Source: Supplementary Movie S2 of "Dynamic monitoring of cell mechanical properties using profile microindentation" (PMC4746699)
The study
The authors press a glass microindenter onto single cells while viewing them from the side, to measure stiffness and force relaxation over time. One test is how these properties evolve when endothelial cells are exposed to cytochalasin-D, a drug that acts on actin filaments.

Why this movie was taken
It is a separate imaging experiment, without indentation, to check what the drug does to actin in the same cell type. Bovine aortic endothelial cells (BAECs) were transfected with LifeAct-GFP, a live-cell marker of actin filaments (shown in grey; brighter means more marker signal), and incubated in culture medium containing 1000 nM cytochalasin-D. Single panel, fluorescence microscopy, one cell seen from above or below rather than in profile. The experiment lasts 120 min, played 300 times faster than real time; with 120 frames this is about 1 min per frame. No clock or scale bar is visible in the frames supplied. The exact moment of drug addition relative to the first frame is not stated.

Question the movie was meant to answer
Does the actin organisation of an endothelial cell change during incubation in cytochalasin-D, and if so how, where and when?

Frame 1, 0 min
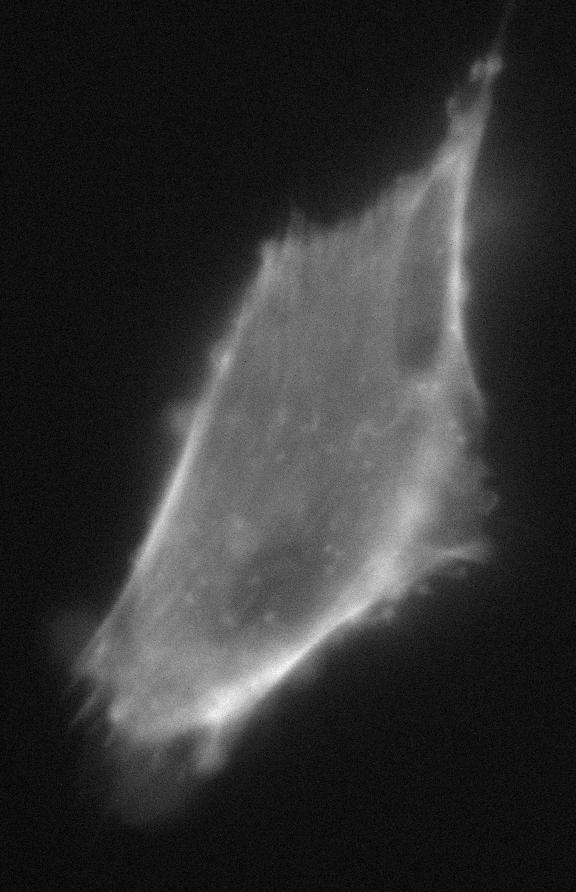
This endothelial cell is still spread and under tension, held in shape by an actomyosin cytoskeleton. In adherent endothelium, actin filaments turn over constantly: subunits add mainly at barbed ends, while myosin II pulls on bundles anchored at focal adhesions. Cytochalasin-D caps barbed ends and blocks this growth, so existing filaments are no longer properly renewed and, in other cells, bundles break and collapse into foci. The movie asks whether, where and when that happens here.

LifeAct is strongest in thick bundles along both long flanks. Their smooth, inward-bowed course between the cell's corners is what contractile cables strung between adhesions would produce. Fainter parallel fibres run lengthwise through the cell body toward the serrated edge beside the tapered tail, and thin spikes at the opposite end are probably retraction fibres or filopodia. The diffuse signal between them likely combines cortical actin with unbound or G-actin-bound LifeAct, so brightness alone does not measure filament amount.

Small puncta and curls dot the interior, and rounded bulges line parts of the margin. These could be ordinary endocytic actin, ruffles and blebs, or early drug effects; since the time of drug addition is unknown, this frame may not be an untreated baseline.

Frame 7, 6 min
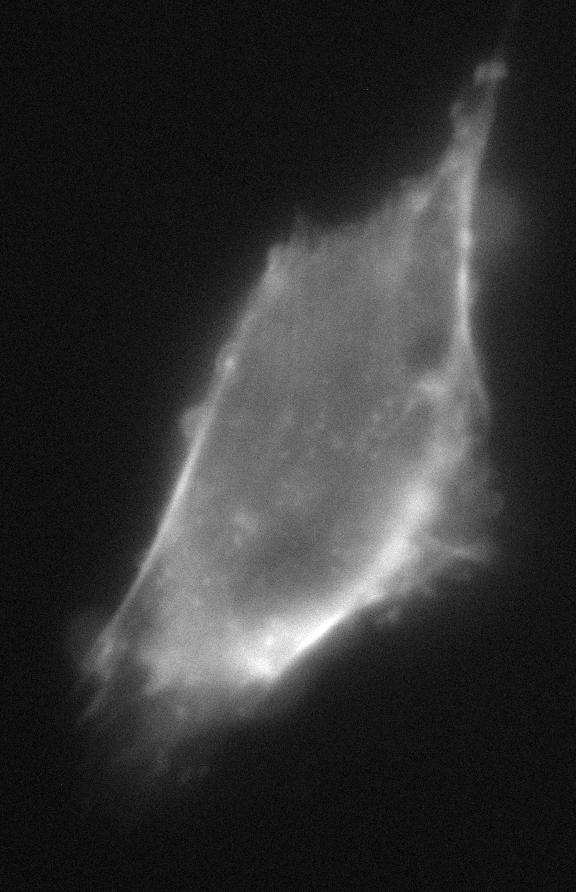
The end of the cell opposite the tail is pulling inward, the first clear local reorganisation of actin. The spur beyond the long flank bundle persists through 2 min but is no longer distinct by 3 min, when LifeAct concentrates into a bright node at the bundle's end. That node and the dense border beside it then creep toward the cell body until 6 min, leaving a dim, ragged fringe with a few streaks, probably thin membrane and retraction fibres.

Myosin II gathering actin as an anchorage slips or the network locally yields would explain both the compaction and the inward movement. The stepwise retreat over minutes differs from the seconds-long recoil typical of a cut stress fibre. Cytochalasin-D could weaken this end, but ordinary edge retraction would look similar.

Both flank cables and the tail persist, so there is no general collapse. The fine lengthwise fibres fade and return between frames, probably with focus, so their faintness now is not evidence of loss.

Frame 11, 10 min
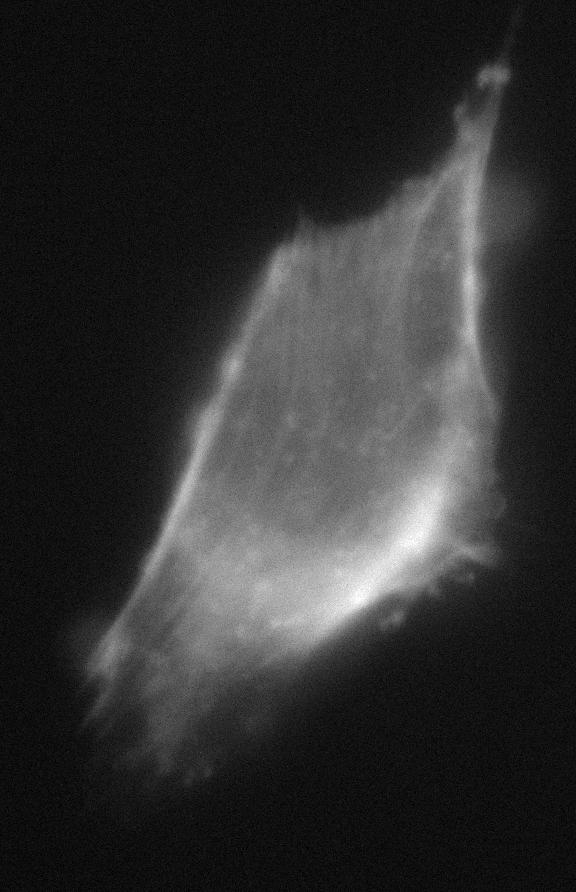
The dense actin at the end opposite the tail keeps drawing toward the cell body, but the thin margin it leaves behind is still attached. The inner end of the LifeAct-rich border creeps inward between 6 and 10 min, while the outer limit of the fringe barely moves. Actomyosin is therefore probably compacting the thicker cortex over a thin layer that adhesions still hold down. The node softens abruptly at 8 min, partly returns as small spots at 9 min and blurs again at 10 min, so its fading is not evidence of disassembly.

As the node softens, fine lengthwise fibres sharpen in the body and the fringe, and an arc stands out near the tail. A shift of focal plane would explain both changes, and supports the view that these fibres were never lost. The fringe, which I read as mostly bare membrane and retraction fibres, thus still contains aligned actin. The cable along the opposite flank and the tail-side part of the other flank persist; only the fringe-side part of that second flank is withdrawing, so there is no general breakup yet attributable to cytochalasin-D.

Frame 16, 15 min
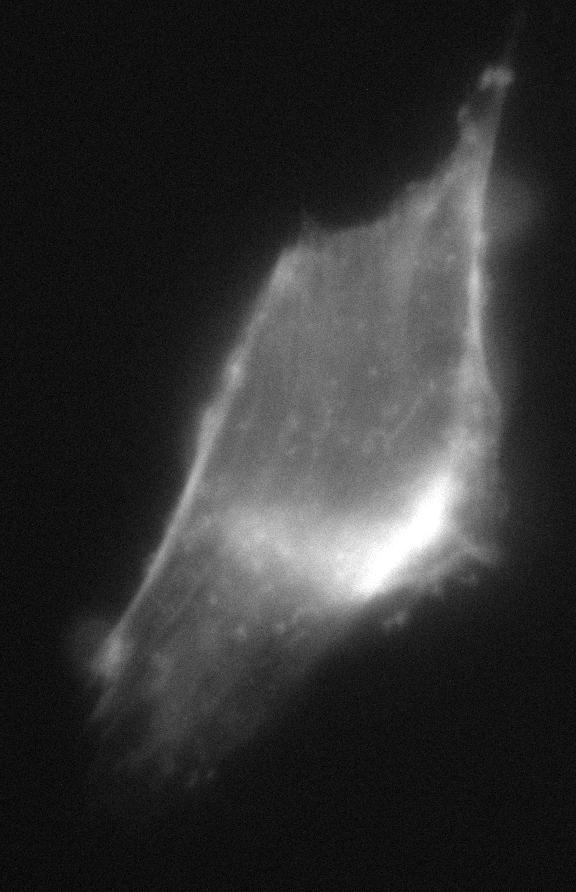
The cell is gathering its thick actin cortex into a shorter, denser mass beside one flank while its thin, attached margin stays behind. The LifeAct-rich border steadily withdraws its end nearest the fringe from 10 to 15 min, and the remaining segment brightens, apart from a slight softening at 13 min. Shortening with brightening suggests that myosin II is compacting existing filaments, which needs little new assembly. The cell body may also be thickening there, which would raise widefield signal without adding actin.

The fringe widens inward, exposing fine aligned fibres and puncta. Several puncta hold position from about 11 min as the dense border retreats past them, strengthening the two-layer reading: they probably sit in the substrate-attached layer, perhaps at adhesion remnants or small actin foci.

The opposite cable, the tail-side part of the mass's own flank and the tail's attachment all hold, but the fringe-side part of that flank bundle has gone into the mass. This lopsided compaction fits a cytochalasin-weakened network contracting where it yields first, but ordinary retraction of this end remains possible.

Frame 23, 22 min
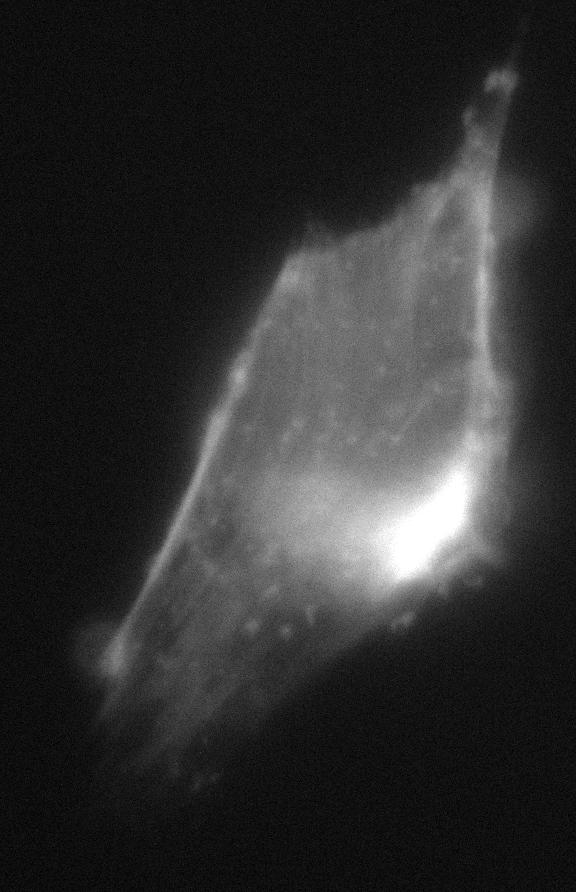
The thick cortex at this end is rounding up from a strip into a compact mound, still drawn toward one flank. The LifeAct-rich strip shortens steadily from 15 to 22 min, with its fringe-side end moving most, and broadens as it does so. Its paler extension also draws back from the opposite flank and loses definition. Nearby puncta and fibres stay sharp, so this blurring is not just a focus shift and suggests that the mound rises above the thin layer. Myosin II gathering existing filaments remains the likeliest cause, though the added thickness, with its diffuse LifeAct, probably contributes to the glow.

The outer margin barely moves. At 15 min the strip's end lay against it, but by 22 min a dim, punctate sheet separates the two, so adhesions apparently still hold the thin layer.

The opposite cable and the tail-side cable above the mound persist, without cell-wide foci. The tail stays attached at its tip, although LifeAct at its base is slowly thinning. Contraction remains mainly local, so a cytochalasin-D effect is plausible but unproven.

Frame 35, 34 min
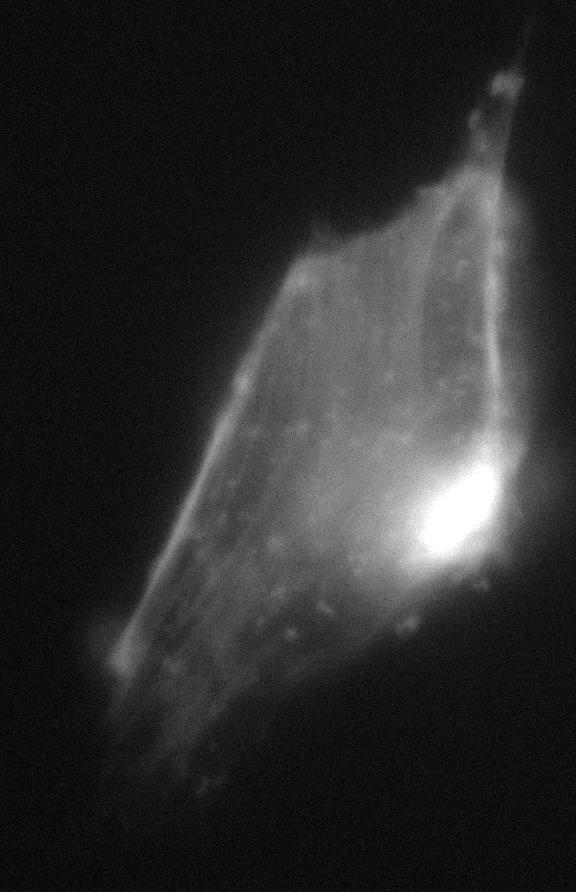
The contracted cortex has largely finished shortening and is now held as a compact mass against one flank, while the same flank begins to let go of the tail. Between 22 and 34 min the LifeAct-rich mound creeps toward that flank, filling the notch beside the cell corner, and its paler arm spreads into a weak haze. Myosin II probably keeps reeling this side of the network in. The mound's core is saturated, so further actin gain there cannot be judged.

The bright end of the tail-side cable withdraws from the tail base, mostly between 22 and 27 min, although the tail's tip stays fixed. A large bulge beside this base, present since the start, flattens over the same minutes, as a slowly retracting bleb might. A new diffuse bulge meanwhile swells beside the mound from about 24 min, probably a bleb pushed out where cortex is contracting.

Puncta in the thin layer stay fixed relative to the tail tip and outer fringe, so the mound again slides independently of the adhered layer. The opposite cable, the arc and the lengthwise fibres remain continuous; the oblique interior fibre comes and goes, probably with focus. Any cytochalasin-D action still spares most anchored bundles.

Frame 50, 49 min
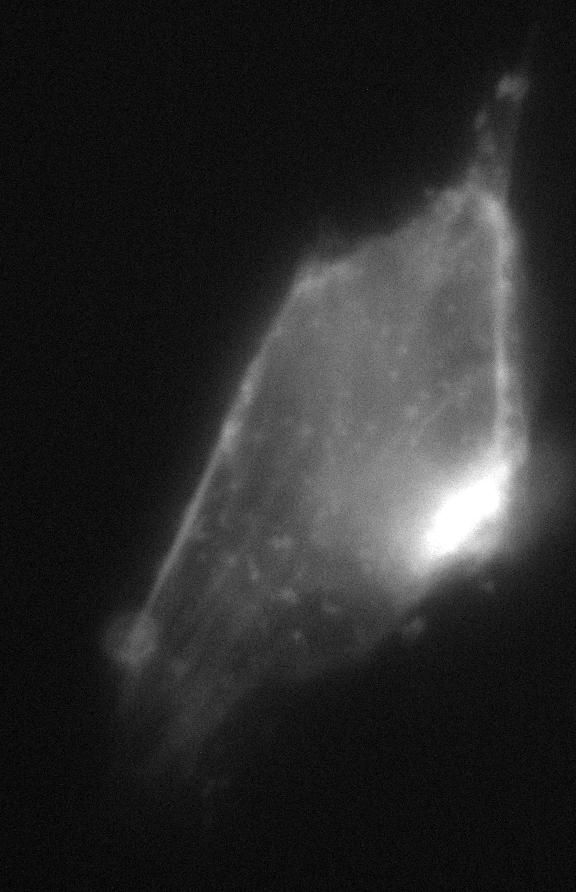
The tail is losing its bundled actin, and the cable that fed it now ends in a rounded shoulder at the tail base. From 34 to 49 min LifeAct at this base falls by about a quarter, several times the loss across the whole cell, and leaves a thin strand and puncta, while the tail's tip stays where it was. The cable has probably slipped or been pulled back by myosin II, with little new assembly to replace it if cytochalasin-D is capping barbed ends.

The cable opposite the mound is far steadier: measured against fixed puncta it shortens by only about 2%. The spikes beyond its fringe-side corner grow faint between 46 and 49 min, which makes it look shorter, and its LifeAct becomes uneven, with a thin stretch beside brighter knots. The rounded bulge at this corner has been there since the start; it becomes sharp at 47 to 49 min, probably as the focal plane moves to it. The arc near the tail and most lengthwise fibres blur in the same minutes, so focus is likely behind this group of changes, although some local weakening is not excluded.

The response therefore now includes the tail, which is consistent with cytochalasin-D but also with ordinary tail retraction.

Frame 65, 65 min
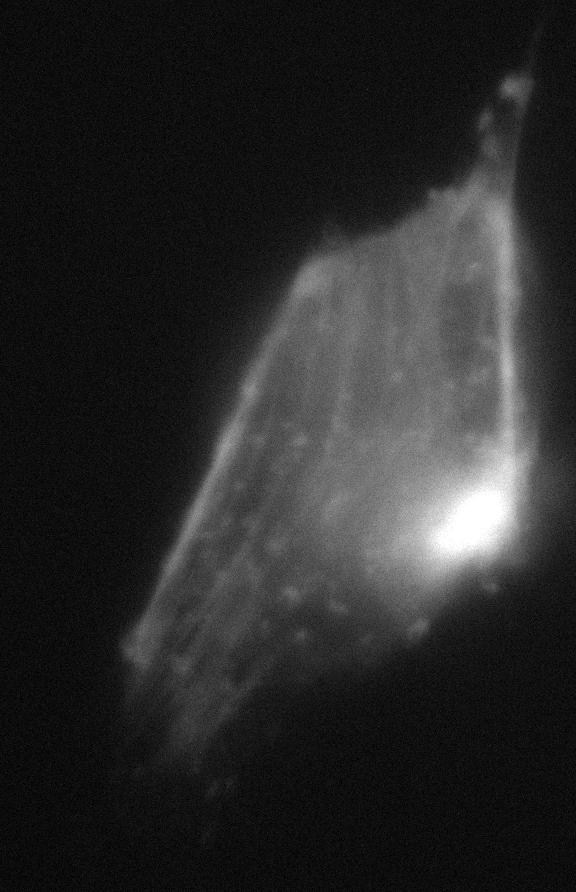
The cell's contraction has nearly paused, and its remaining anchored bundles are still intact. Between 49 and 65 min the surviving cables on both flanks stay continuous. The fringe-side corner of the opposite cable creeps inward by only about 1% of the cable's length, so adhesions are apparently almost balancing myosin II's pull. The LifeAct-rich mound slowly becomes shorter and rounder, a modest continuation of compaction, though its core remains saturated. The tail base loses little more signal.

Lengthwise fibres in the body and fringe return, first faintly and then clearly by 65 min, while the cable opposite the mound looks broader and more even. These fibres reappear where they were before, so a focal plane shift explains this better than new assembly, which capped barbed ends would hinder. It also supports focus, rather than disassembly, as the cause of their faintness at 49 min.

The bulge at that cable's fringe-side corner fades from about 59 min and leaves a small nub, consistent with the slow retraction of a bleb that had lasted about an hour, although focus may contribute. Cytochalasin-D has still produced no visible cell-wide breakdown; stable bundles may resist it longer than the cortex.

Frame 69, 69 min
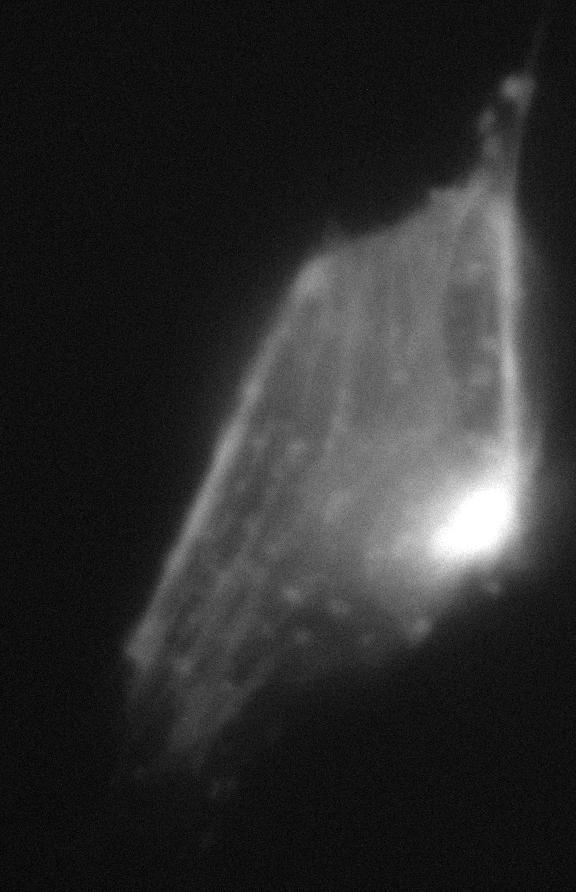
The cell is holding a near-steady balance between contraction and adhesion, with no clear reorganisation of actin from 65 to 69 min. The LifeAct-rich mound stays against its flank, and its slight changes in outline are no larger than the variation between neighbouring frames. Both flank cables remain continuous, and the corners, tail and puncta of the thin layer keep their positions, so the anchorages are probably still carrying myosin II's pull.

The arc near the tail is distinct again at 69 min, on the same course as before, and a lengthwise fibre in the body stays traceable throughout. The arc's fading at 49 min was therefore probably a focus effect rather than disassembly.

The persistence of these bundles suggests that any barbed-end capping has not yet broken them. Stable, crosslinked filaments may need little new assembly over this period, but because the time of drug addition is unknown, this pause cannot measure their resistance to cytochalasin-D.

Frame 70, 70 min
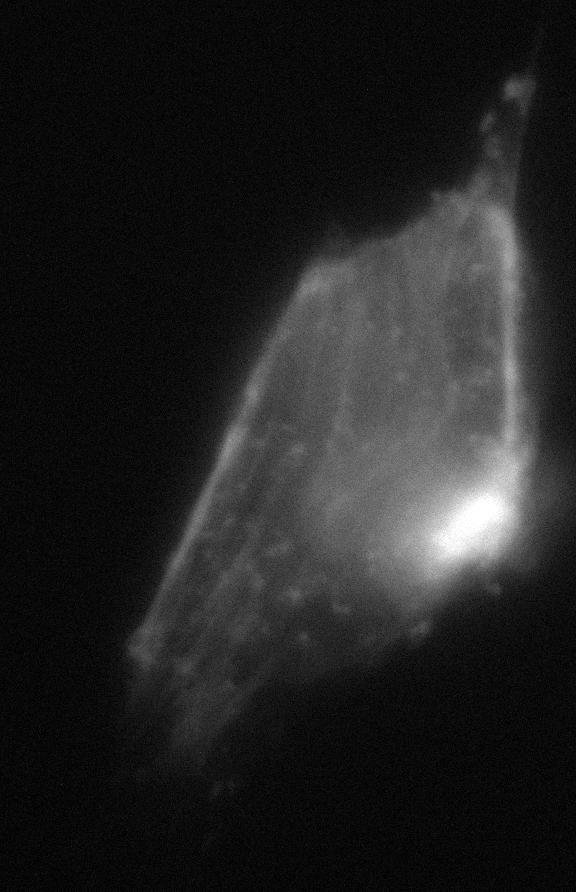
The cell shows no contraction step or breakdown over this minute. The rounded shoulder where the mound-side cable meets the tail stands out more sharply, but it formed earlier and was already visible at 49 min; a softer focus partly hid it at 69 min. The opposite cable's tail-side corner keeps its place relative to the tail and the fixed puncta, so its anchorage is apparently not slipping under myosin II tension.

A shift of focus together with a dimming of the whole field explains the other differences. Both cables look thinner and more knotted, puncta are crisper, the arc dims and the mound's saturated core shrinks, all at once and across the cell. Thinner cables are therefore not evidence that cytochalasin-D has disassembled actin.

Because puncta sharpen while the arc fades, the two probably lie at different heights, so my earlier use of both to identify the substrate-side plane was too confident.

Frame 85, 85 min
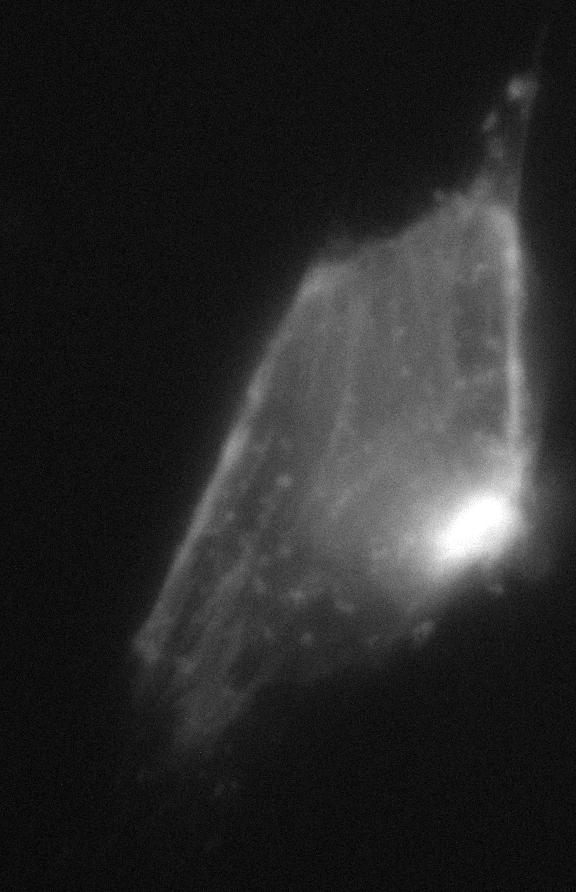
Contraction is slow and confined mainly to one anchorage, and the cell still shows no general actin breakdown. The opposite cable's fringe-side corner creeps inward from 70 to 85 min, shortening the cable by about 2 to 3%, as a slowly slipping adhesion might under remaining myosin II tension. Its tail-side corner and the shoulder beside the tail do not progress. The mound stays compact, with no trend beyond its focus-related fluctuations, and a second, smaller bulge becomes discernible at its corner by about 80 min, beside the larger one.

The interior is less static: one LifeAct punctum near the cable opposite the mound, which had stayed almost in place for the first 50 min, now moves steadily toward the fringe, fastest near 75 to 80 min, while most neighbouring puncta hold still. It is probably actin associated with a vesicle or a small mobile focus. Its course away from the mound argues against simple inward contraction, and it shows that not every punctum is an adhesion remnant.

A short side strand near the mound-side cable is clearer from 80 min, but earlier traces and shifting focus leave new assembly doubtful. Persistent cables and fibres still suggest that any cytochalasin-D effect spares stable bundles.

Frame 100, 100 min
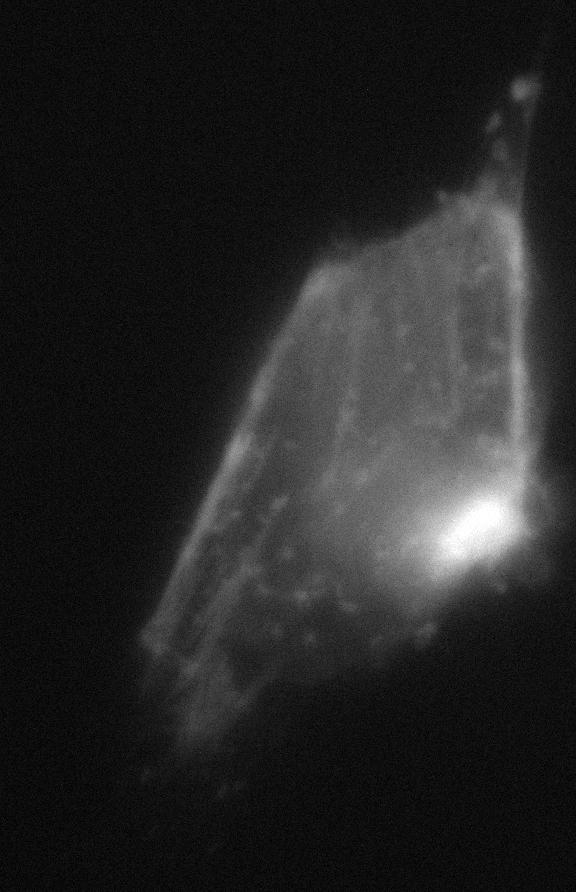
The adhered fringe is opening up: between 85 and 100 min a dark gap widens between its aligned strands, losing about a third of its LifeAct while the strand beside it stays as bright as before. The sheet's actin is probably thinning or being drawn into the neighbouring strands there. That is where capped barbed ends could leave a fine mesh unrepaired, but membrane retraction would look similar.

The fringe-side corner of the opposite cable creeps further inward at about its earlier pace, as expected of an adhesion yielding gradually under myosin II tension. Both surviving cables stay continuous, and the mound stays compact without a clear trend. The larger bulge at the mound's corner shows a LifeAct rim by about 99 min, probably a bleb lined by cortical actin.

The mobile LifeAct punctum keeps moving toward the fringe but slows gradually, and from about 90 min it lies in line with a short oblique strand. It may be travelling along that bundle or being pulled by it; alignment alone cannot distinguish these, and the strand could simply have come into focus. A lengthwise fibre near the mound-side cable can be followed further toward the mound by 93 min, perhaps only through focus or realignment. These bundles still show no general breakdown attributable to cytochalasin-D.

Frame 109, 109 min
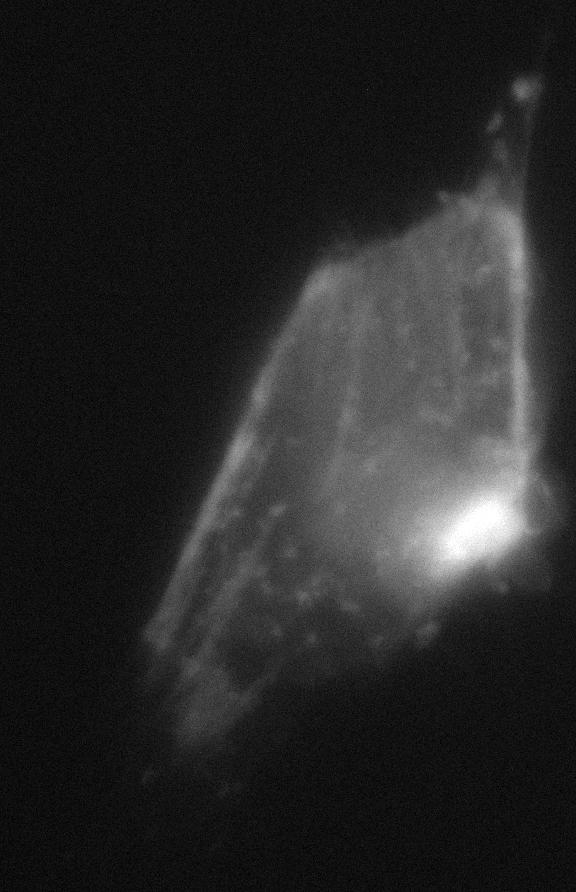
The cell keeps most of its anchored actin in place, but one anchorage goes on slipping. From 100 to 109 min the fringe-side corner of the opposite cable moves inward by a further 1 to 2% of the cable's length, somewhat faster than before. A drift of the whole cell partly masks this, but it is clear against the fixed puncta. Its adhesion is therefore probably still yielding under myosin II's pull, while both surviving cables remain continuous and the mound keeps its place.

Other activity is small. The punctum travelling toward the fringe continues slowly along the line of its oblique strand, while others near the central lengthwise fibre shift very slightly toward the tail. These opposite directions suggest local transport, perhaps of vesicle-associated actin, rather than one inward contraction. The gap in the fringe barely widens further.

At the corner by the mound, the rounded bulge persists and its LifeAct rim is seen repeatedly through these minutes. It is probably a bleb with cortical actin; blebs in other cells usually retract within a minute or two, so capped barbed ends might be slowing its recovery, although other causes of a long-lived bleb are possible.

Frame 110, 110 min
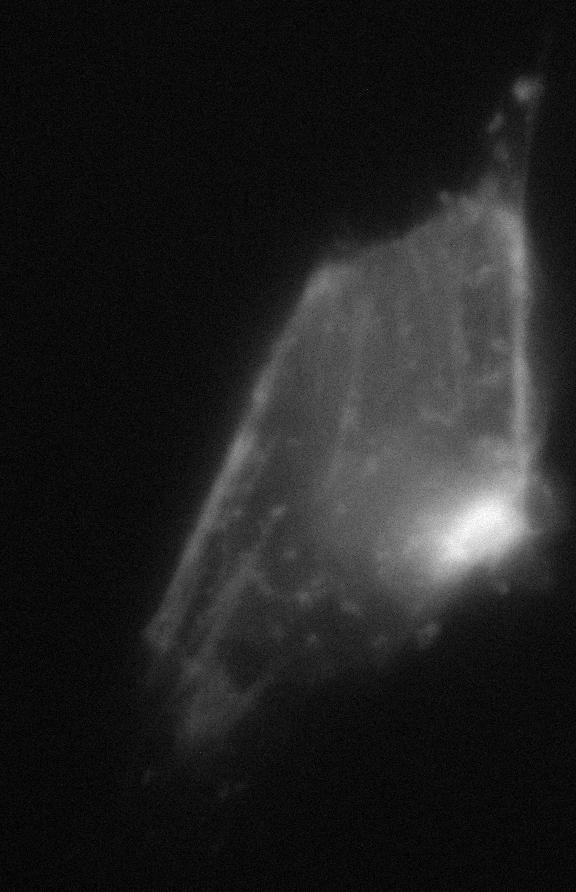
The cell keeps contraction and adhesion close to balance over this minute, and its actin shows no real reorganisation. The surviving cables stay continuous between the same corners, the puncta of the thin layer hold their places, and the tail keeps its attachment, so the anchorages are probably still carrying myosin II's pull.

The mound's saturated LifeAct core softens without the mound changing place, while the cable opposite it and a few interior fibres look slightly crisper. The whole field dims at the same moment, so a small change of focus and illumination explains this better than actin loss within a minute. The rim of the bulge at the mound's corner dims with everything else but remains traceable, so the bulge is still best read as a bleb lined by actin.

Cytochalasin-D has still not visibly broken the main anchored bundles; this does not exclude faster turnover or weakening of finer cortical actin, which this view cannot resolve.

